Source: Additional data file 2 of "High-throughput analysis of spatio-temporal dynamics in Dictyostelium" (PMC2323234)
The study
The authors use a camera robot to film the development of more than 2,000 clonal Dictyostelium populations in parallel, and compare insertional mutants with wild type stage by stage.

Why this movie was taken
It is the wild-type (AX4) reference for early development. Cells were washed out of growth medium and plated as a monolayer on non-nutrient 1% agar at 22°C (about 7,000 cells/mm² in these experiments). Darkfield optics, no fluorescent marker. The recording behind it is described as the first 10 hours, one image every 40 s, each the average of five quick frames. Here successive averaged images are subtracted, so mid-grey means no change and brighter or darker means a change in optical density between frames; such changes reflect cell shape changes in response to extracellular cAMP. Single panel, no clock or scale bar. The imaged area was 16.8 × 12.6 mm, so about 50 µm per pixel if uncropped. The file has 300 frames, against 800 recorded; which period it covers, or whether frames were skipped, is not stated.

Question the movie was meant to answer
How does the optical-density signal of a wild-type population vary in space and time during early development?

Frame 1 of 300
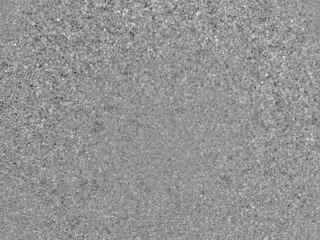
The population is a starved monolayer of *Dictyostelium* amoebae that has not yet, in this frame, joined into a common signalling rhythm. From other work, starvation switches on the genes for a cAMP relay: the receptor cAR1 detects extracellular cAMP, adenylyl cyclase ACA makes more, and the cells secrete it to excite their neighbours. Receptor adaptation then makes each cell briefly refractory while phosphodiesterase clears the signal, so pulses travel outward as waves while cells crawl inward toward the source. A cAMP stimulus also makes cells round up (cringe) and then elongate, which changes how they scatter darkfield light. The movie therefore tests when and where thousands of cells begin changing shape together, with cAMP itself inferred rather than seen.

Here the difference signal is only fine, random speckle, with no bands, rings or spirals. At roughly 50 µm per pixel, each pixel would pool some 17 cells, so the grain probably reflects small groups moving and changing shape independently, plus camera noise. The speckle is stronger toward the upper and lateral parts of the field than in the centre, which could reflect uneven illumination or cell density as easily as activity. Cells may already be secreting cAMP, but no field-wide coordination is visible.

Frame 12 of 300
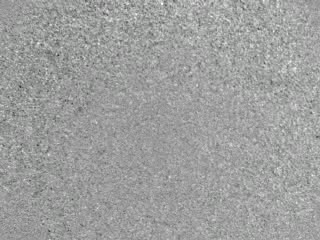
The amoebae still show no shared signalling rhythm: the speckle is redrawn from one frame to the next, but no patch of cells changes shape together and no band travels. At 40 s per frame the interval lasts about 7 minutes, close to one cAMP pulse period in other *Dictyostelium* work, so a strong field-wide wave should have begun to show. Its absence suggests that too few cells can yet relay cAMP, probably because receptor and cyclase levels are still rising. Weak or local pulses could still be hidden in the grain.

The quiet centre and busier margins stay in place throughout, which favours a fixed difference in lighting or cell density over a spreading response. The overall brightening in frame 12 exceeds the earlier flicker, but it affects the field at once and no front accompanies it, so it says nothing about relay. Frames 4, 6 and 11 show coarse relief from sideways image shifts, so in those frames much of the grain is not the independent cell movement I suggested.

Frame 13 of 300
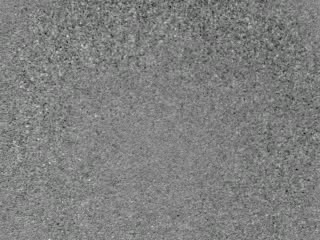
The amoebae have not visibly changed state: the speckle is redrawn, but no group of cells brightens or darkens as a patch and no front moves through the monolayer. The whole field does swing from brighter to darker than no-change in one step, most strongly in the busier upper and lateral regions, but cAMP relay is an unlikely cause. In other *Dictyostelium* work, waves travel a few hundred micrometres per minute, so at 40 s per frame one would cross well under a millimetre of this 17 mm field. Cells cringing everywhere at once would need to be already synchronised, and a reversal within one frame is fast for a response that usually plays out over minutes. A brief lamp or exposure fluctuation fits better: each frame here is the earlier image minus the later one, so a single dimmer image gives a positive difference followed by a negative one. The population therefore still looks uncoordinated, though weak local pulses could be hidden.

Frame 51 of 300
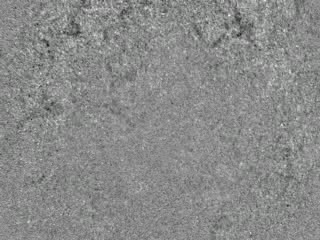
Groups of neighbouring amoebae have begun changing shape together, the first clear local coordination in this movie. Faint strands can already be made out in the upper monolayer around frame 43, and by frames 50-51 irregular dark patches and short, curved strands stand out in the upper and left parts, with fainter ones toward the centre and lower edge. They are up to about 1-2 mm long, so each probably spans hundreds to a few thousand cells. Flicker or a camera shift would not pick out such scattered clusters.

The likely cause is that enough cells now carry cAR1 and ACA for a pulse to be relayed to neighbours before it dies out. The broken shapes suggest many weak initiation sites and patchy excitability, but no strand has yet been followed travelling, so waves remain unproven. The quieter centre may respond too, with poorer optical contrast.

Sideways image shifts recur through much of this interval, for example in frames 19-20, 38-42, 44 and 47, and could hide still earlier, weaker clusters.

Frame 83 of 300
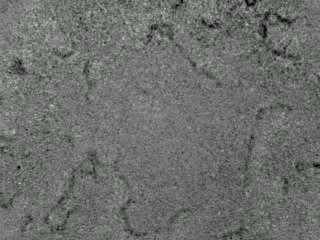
The amoebae now relay the signal over millimetres: the scattered patches have given way to sharp, curved bands, some about 5 mm long, reaching the lower monolayer and the edges of the quiet centre. One band on the right advances toward the centre by about 1 mm in five frames, so the travelling waves left unproven earlier are now supported. At 40 s per frame this is roughly 300 µm/min, in the range known for cAMP waves. Several arcs reappear in similar places about 11 frames apart, suggesting a rhythm near 7 minutes.

Each dark line marks a sudden rise in light scattering, because each frame is the earlier image minus the later one. In other dark-field work the light bands are elongated cells in high cAMP and the dark bands are round cells in low cAMP (PMC5874059), so the lines probably mark cells elongating as the wave arrives rather than rounding up. Increasing cAR1 and ACA would strengthen the relay, while refractory cells behind would keep each band narrow. Many bands are broken or hooked at their ends, probably where they met poorly excitable or refractory cells. Such free ends can curl into spirals, but no full rotation is established here.

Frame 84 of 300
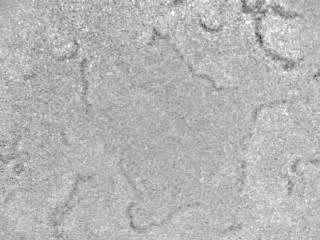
The relay waves keep advancing through the monolayer, and neighbouring fronts travel in different directions, so a camera shift cannot explain their movement. The upper-right front expands left and down, the long right-hand front continues toward the quiet centre, and the lower-left front moves right. Each advances about 0.2-0.4 mm in this single step, broadly consistent with the earlier speed estimate. Many local sources or free wave ends are therefore probably pacing the population rather than one dominant centre.

Cells inside the upper-right arc now give a brighter signal than the surrounding field, which probably means their shape change is reversing as they adapt and phosphodiesterase clears cAMP. The general brightening is flicker.

In the upper left, a small arc curls further around its right flank while a nearby vertical front moves left, leaving a few hundred micrometres between them. If they meet, both should die out, because each leaves refractory cells behind it. That collision has not happened yet.

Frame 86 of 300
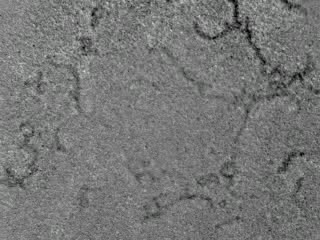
The relay waves are now running into each other, and the result depends on how they meet. In the upper left, the small arc and the vertical front make contact; by the end of the interval the bridge between them has broken. A single curved front continues to the left, and a separate patch remains above. Cells at the contact were probably excited from both sides and left refractory, so only the outer arms survived. My earlier statement that both waves should die out was therefore too strong.

In the upper right, the small expanding arc has joined the large front in a cusp. Below it, the front coming from the upper centre reaches the long right-hand front, while the large arc closes on it in a mesh of short pieces. Meanwhile, the lower-left front shrinks to a faint remnant, probably failing in poorly excitable or refractory cells, and a scalloped arc enlarges at the left margin. Such encounters probably carve the monolayer into signalling territories, but none looks stable yet.

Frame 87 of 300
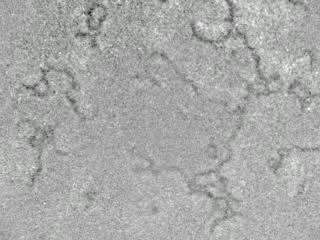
The relay waves keep cancelling where they meet, while their free parts travel on. The front from the upper centre has lost its link to the long right-hand front, and the mesh where the large arc closed is breaking up and fading. Both fit fronts meeting cells already excited from the other side. By contrast, the upper-right small arc and the right-hand front each advance about 0.2-0.4 mm, in line with the earlier speed.

In the lower centre, cells near the small loops now form one thin line continuous with the right-hand front, while the left part of the arc below has largely faded. If that arc had moved there, it would have covered about 1 mm in one 40 s step, too fast for relay, and no frame is missing here. More likely, separate groups fired almost together and their fronts fused. In the upper left, cells have closed a patch into a ring about 1 mm wide, perhaps a new local source or a curled wave end. The field-wide brightening is flicker.

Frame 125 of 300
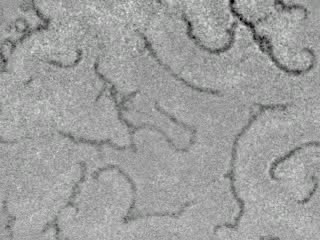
The population has moved from short, broken pulses to repeated wave trains launched from persistent pacing regions. Near the right margin, cells send successive fronts inward about 2-2.5 mm apart, each advancing about 0.27 mm per frame. That is roughly 400 µm/min, faster than the 300 of the early fronts, and the period is now about 9-10 frames, roughly 6 minutes at 40 s per frame, slightly shorter than my earlier estimate of 7.

Behind the leading front, two curled free ends now face each other, and hooked ends recur there. Over the last 20 frames or so the firing phase winds once round such points, so rotating spiral waves already pace this region and many others: about 30 turning points can be picked out across the field. A spiral tip keeps re-entering cells as they recover, needing no dedicated pacemaker.

The fronts are longer and smoother, probably because more cells now relay reliably, and they cross the formerly quiet centre, so its cells are excitable. Where the upper-right and right-hand fronts met, the junction is gone by frame 125, consistent with mutual annihilation. Toward the left, fronts remain branched and fragmented, with small loops, so no single source yet dominates.

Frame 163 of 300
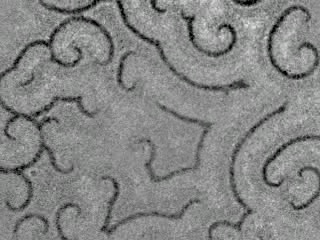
The relay has organised into rotating spiral waves that divide the monolayer into signalling territories. In the upper right, upper centre and right margin, curled wave ends recur around nearly fixed cores, and the fragments on the left now also resolve into small spirals. The firing phase winds once around each of about 28 points, half turning each way, so the rotation is real: each free end re-enters cells as soon as they recover. The cores are already the same ones near the start and the end of this interval, which means that the pattern of centres is laid down early and mainly becomes clearer.

The fronts return to almost the same positions about every 7 frames, roughly 5 minutes at 40 s per frame, so the rhythm has quickened from my earlier 9-10 frames. On the right, spacing has tightened to about 1.7 mm. Faster recovery, perhaps through more phosphodiesterase and cAR1, could explain both.

Fronts from surrounding spirals close in on the central cells as a shrinking loop and vanish. A hooked end at the left edge of that territory recurs too, sweeping round as a small curl in frames 157-160, so even the centre has a rotating neighbour on its flank. The upper-centre and right-hand fronts repeatedly end near the same places, where they meet the upper-right spiral's waves, so boundaries I called unstable are now settling there.

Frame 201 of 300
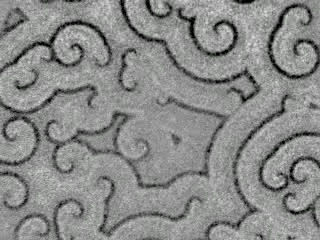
Spiral pacing has locked in. About 28 cores stay fixed to within roughly 0.1 mm, and fronts across the field return to almost the same places about every 6 frames. At 40 s per frame that is close to 4 minutes, quicker than the earlier 5, and different parts of the field now fire at nearly the same period. Successive right-hand fronts tighten from about 1.8 to 1.4 mm, so the waves are also slightly slower, by roughly a tenth. Probably each front now enters cells that have only partly recovered from the last.

The existing cores become easier to see as their arms wind tighter; none is clearly new. In the upper left, a short streak grows into an arc curled at both ends, a counter-rotating pair of cores that keep their places. Left of centre, broken fronts resolve into small curls, and the one at the edge of the central territory now turns as a clear spiral. Fronts in that territory still shrink inward, leaving a small remnant where they probably annihilate.

The darker, sharper bands suggest stronger or more synchronous shape changes. No aggregation streams are evident.

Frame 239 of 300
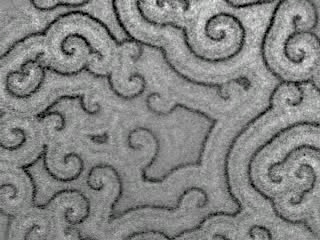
The spirals hold their territories while their rhythm settles. Fronts still recur about every 6 frames, roughly 4 minutes at 40 s per frame, so the earlier quickening has levelled off. Recovery from adaptation probably now limits how soon cells can fire again. The same 28 or so cores keep their positions, and no centre is seen to be lost or overrun.

The curl at the edge of the central territory has become an effective source: its arm now forms the territory's left front, where fronts from further left used to close in. In the upper left, both ends of a short front curl inward as it grows into a heart-shaped loop, as expected for a counter-rotating pair. Nearby, the double-ended arc now joins the upper-left spiral's outer front as it spreads, leaving one curled end below. On the right, the hook at the long front's upper end winds into a tighter curl around an existing core.

Right-hand spacing is slightly tighter at about 1.3 mm, and the fronts are correspondingly slower, about 315 µm/min. Many centres therefore coexist, probably because they fire at almost the same period, and aggregation streams are still not evident.

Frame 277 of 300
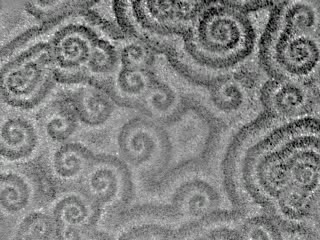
The cells have begun to turn the cAMP rhythm into directed movement. The bands broaden by about a third to a half, weaken and become granular, with fine striations running across them toward the spiral cores, strongest around the upper and right-hand ones. The undifferenced recording of the same field explains this: thin dark gaps open along the boundaries between spiral territories early in this interval, bright spots form at cores, and by its end short files of cells point at the upper and right-hand cores. Cells moving inward by chemotaxis, and thinning out at the borders, would produce all three. So this is early aggregation, although continuous streams cannot be made out in the difference images.

The spirals also wind tighter: right-hand spacing falls from about 1.3 to 1.0 mm while fronts still recur about every 6 frames, so the waves slow from about 315 to 240 µm/min. In another *Dictyostelium* study, aggregation likewise begins as waves become more frequent and slower (PMC10027319).

The small curls complete extra turns around unchanged cores. The heart-shaped loop's two ends and the hook below the upper-right spiral are now tight, separate spirals. The isolated patch left of centre still flashes once per cycle where fronts meet, so it is a sink between centres.

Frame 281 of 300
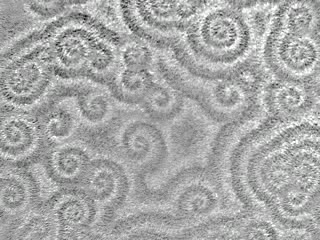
The amoebae in the central territory are completing another firing cycle. Fronts from the surrounding spirals enclose these cells in a polygonal loop about 2 mm across, which contracts within four frames to a filled, fading patch. Each front probably annihilates there because the cells just ahead have been excited from the other side. Meanwhile the arm of the left-central spiral and the front from the lower-centre spiral form a new U-shaped pocket, and the next front from the right follows about 0.65 mm closer. At 40 s per frame that is close to 240 µm/min, as expected from the present spacing and rhythm.

The fine striations run across the bands in different directions, pointing roughly radially around each core. A uniform image shift could not produce this, and the undifferenced recording shows radial files of cells at the same places, so the striations are cells lining up along the local cAMP gradient, although individual cells cannot be resolved. The cores stay in place. Continuous streams and mounds are not visible in the difference images, but the gaps at territory borders show that inward movement has already begun.

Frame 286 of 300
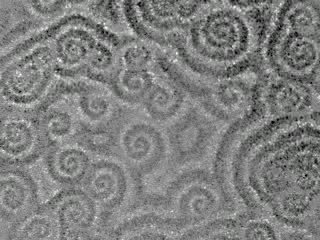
The spirals complete most of another firing cycle, and cells between them act as sinks. In the central territory, the earlier patch fades and the surrounding fronts enclose a new polygonal loop around unfired cells. It shrinks by frame 286 to a small, almost closed remnant, consistent with the 6-frame rhythm. Left of the left-central spiral, another small ring marks a second place where converging fronts probably annihilate.

On the right, fronts from the far-right spiral, the small curl below it and the large lower spiral join into one continuous front. It advances only as far as the neighbouring small curl's territory, then breaks up, leaving a short segment between the two curls. That curl probably survives because its own waves keep adjacent cells refractory.

The striations are strong in frame 285 but much weaker in 286, because a sideways image shift in 285 exposes them and none does in 286. What the shift reveals is real: the undifferenced recording shows cells already in short radial files around the cores at this time, coarser than before, so streaming is beginning even though the difference images hide most of it.

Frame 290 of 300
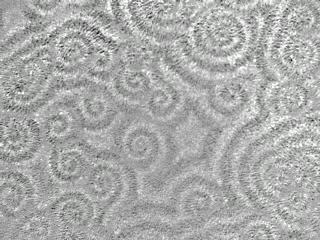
The spirals complete another firing cycle without exchanging territory. The central sink's shrinking loop fills in a frame after 286 and fades, and by frame 290 the next polygonal loop, about 2 mm across, already encloses unfired cells there. The previous filled patch came about 6 frames earlier, so the roughly 4-minute rhythm holds. The small ring left of the left-central spiral has vanished too, and surrounding waves are closing on cells there again, supporting its reading as a second annihilation site. On the right, the small curl keeps its core and the broken boundary beside it stays in place.

Radial striations strengthen again, most clearly around the small right-hand curl, the left-margin spiral and the large right-hand bands. Image shifts set how visible they are, but the arrangement is real: in the undifferenced recording the radial files around each core have grown coarser, and dark gaps outline the territories. Cells are therefore gathering toward the cores in early streams, though the difference images show neither continuous streams nor mounds. The overall brightening is flicker.

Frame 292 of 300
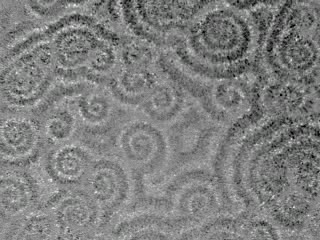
The spirals advance through another third or so of a cycle, with the cores holding their places. In the central territory, fronts squeeze the unfired cells from a loop about 2 mm across to a pocket roughly half as wide. The long right-hand front supplies one side, moving about 0.3 mm in two frames, in line with the recent speed. Between the left-central and lower-centre spirals, cells form a further sink: a diffuse fired patch fades while the next fronts already make a U around it. The two sinks are out of step, as expected if each one's timing depends on its distance from the surrounding cores rather than on a field-wide clock.

The radial texture almost disappears in frame 291, then returns as coarser, short dashes along the upper-right bands and around the small right-hand curl. Its loss is an image effect, since frame 291 has almost no shift to reveal fixed structure; the cells themselves stay in their radial files in the undifferenced recording. Texture strength here therefore cannot measure progress toward streaming, which is under way. The overall darkening fits flicker.

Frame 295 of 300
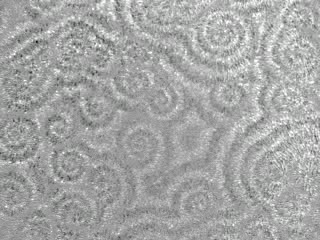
The spirals turn through about half a cycle, and the two sinks complete firing in sequence. In the central territory, the last unfired cells are captured by frame 293, about 6 frames after the previous fill-in, so the roughly 4-minute rhythm holds. That patch then fades while the next fronts gather around it. Between the left-central and lower-centre spirals, the U-shaped pocket fills only by frame 295, about two frames later. This supports timing set by travel distance from the cores. The right-hand fronts advance about 0.45 mm, half their spacing, as expected, and the cores hold.

In frame 294 the radial striations become strongest, ringing even small spirals on the left and the lower-centre one. A sideways image shift reveals them, but no shift could centre them on so many cores. Radial files of cells around each core are plain in the undifferenced recording by now, so cells are streaming inward over short distances, with chemotaxis toward the cAMP source the probable cause. The difference images themselves still show no continuous streams or mounds, and the brightness swings are flicker.

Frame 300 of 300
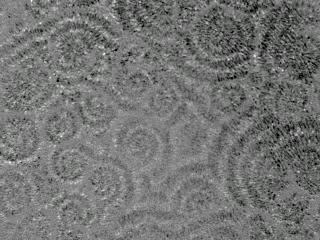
The spirals turn through most of another cycle and end the movie still dividing the monolayer among many small territories. In the central sink, the 293 patch fades, fronts close in again, and by frame 300 a new polygonal loop surrounds the next fading patch. The roughly 4-minute rhythm holds, but right-hand spacing has tightened further, to about 0.8-0.9 mm, so the waves have slowed to about 210 µm/min and relay is still changing.

The radial texture flares in frames 297 and 299 and weakens in 298. Image shifts run sideways in 297 and up-down in 299, which selects which part of a fixed radial arrangement shows; in 299 that is the sides of several cores. The undifferenced recording shows what the arrangement is: fine radial streams converge on bright clumps at the cores, and dark, cell-poor gaps separate the territories. Chemotaxis toward each spiral's centre is the probable cause. Frame 300's darkening of the upper and right regions is flicker.

Overall, cells went from uncoordinated speckle through broken waves to spirals, as pulses quickened from about 7 to 4 minutes. Recording ends with streaming under way but no mature mounds.

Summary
Starved *Dictyostelium* amoebae form an excitable sheet. In other work, cells sense cAMP, change shape, release more cAMP, then become refractory, so waves travel outward and die where they collide. Here cAMP is inferred from shape change. The 300 frames match consecutive images 51-351 of the undifferenced 800-image recording, so the movie starts about 34 minutes into it; times below count from the movie's start at 40 s per frame. Each frame is the earlier image minus the later, so a dark band is a rise in scattering, probably cells elongating.

Until at least frame 13 (9 min) cells showed no coordination. By frames 43-51 (29-34 min) clusters responded together, and by frames 83-87 (55-58 min) broken waves travelled at roughly 300 µm/min, colliding, cancelling and leaving free ends. By frame 125 (83 min) wave trains ran at about 400 µm/min from rotating ends, and by 163 (109 min) about 28 fixed spiral cores were clear. The period fell from about 7 to 4 minutes by frame 201 (134 min), then nearly levelled off. Spacing and speed kept falling, to about 0.8-0.9 mm and 210 µm/min at the end (200 min). Difference images show no continuous streams, but the undifferenced recording shows dark territory borders from about frame 250 and fine radial streams by the end. Mature mounds come later.

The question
The signal changes from unstructured speckle (frames 1-13), through local patches (43-51) and broken fronts (83-87), to wave trains (125) and spirals (163-300). The bands become stronger and sharper to about 201, then broader, granular and about half as strong by the end. In space, waves leave many cores and vanish in sinks between them. The upper and right regions show the strongest contrast throughout; the centre is dimmer in the undifferenced images too, so part of that is lighting.

The movie answers the question clearly for wave pattern, speed and relative timing, but only partly for amplitude, because flicker, image shifts and uneven lighting affect brightness. Time since starvation is known only from the start of recording, and the stated 10 hours for 800 images would imply 45 s rather than 40 s.

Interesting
1. Right-hand spacing fell from about 1.3 to 0.8-0.9 mm (frames 239-300) while the period stayed near 6 frames, so waves slowed by about a third. Slowing at aggregation onset is known, with spiral circulation at the core proposed to set frequency and speed (PMC10027319); there the period shortens at the same time, whereas here it had almost settled. I am confident of the slowing, not its cause. Imaging a cAMP reporter alongside darkfield, with phosphodiesterase or adenylyl cyclase altered, would test whether excitability or cell rearrangement is responsible.

2. Spirals did not multiply or take each other over: about 28 cores, half of each handedness, kept their places from about frame 135 to 258, and 27 of them lie within about 0.2 mm of a later aggregate. The spread of local periods narrowed to 5.9-6.2 frames, so no core may have been fast enough to win. Coexistence is clear; that mechanism is a guess. Resetting the field with a cAMP pulse before or after about frame 125, or pacing one core faster by light, would test when the map of aggregation centres becomes fixed.

3. Radial texture around many cores (frames 277-300) is real: the same radial files appear in the undifferenced recording, coarsening steadily, while image shifts decide which frames reveal them here. Borders thin out before files are obvious, which suggests inward movement begins early, but cells are unresolved. Tracking sparsely labelled cells, in wild type and chemotaxis mutants, would show whether the borders form by directed movement.

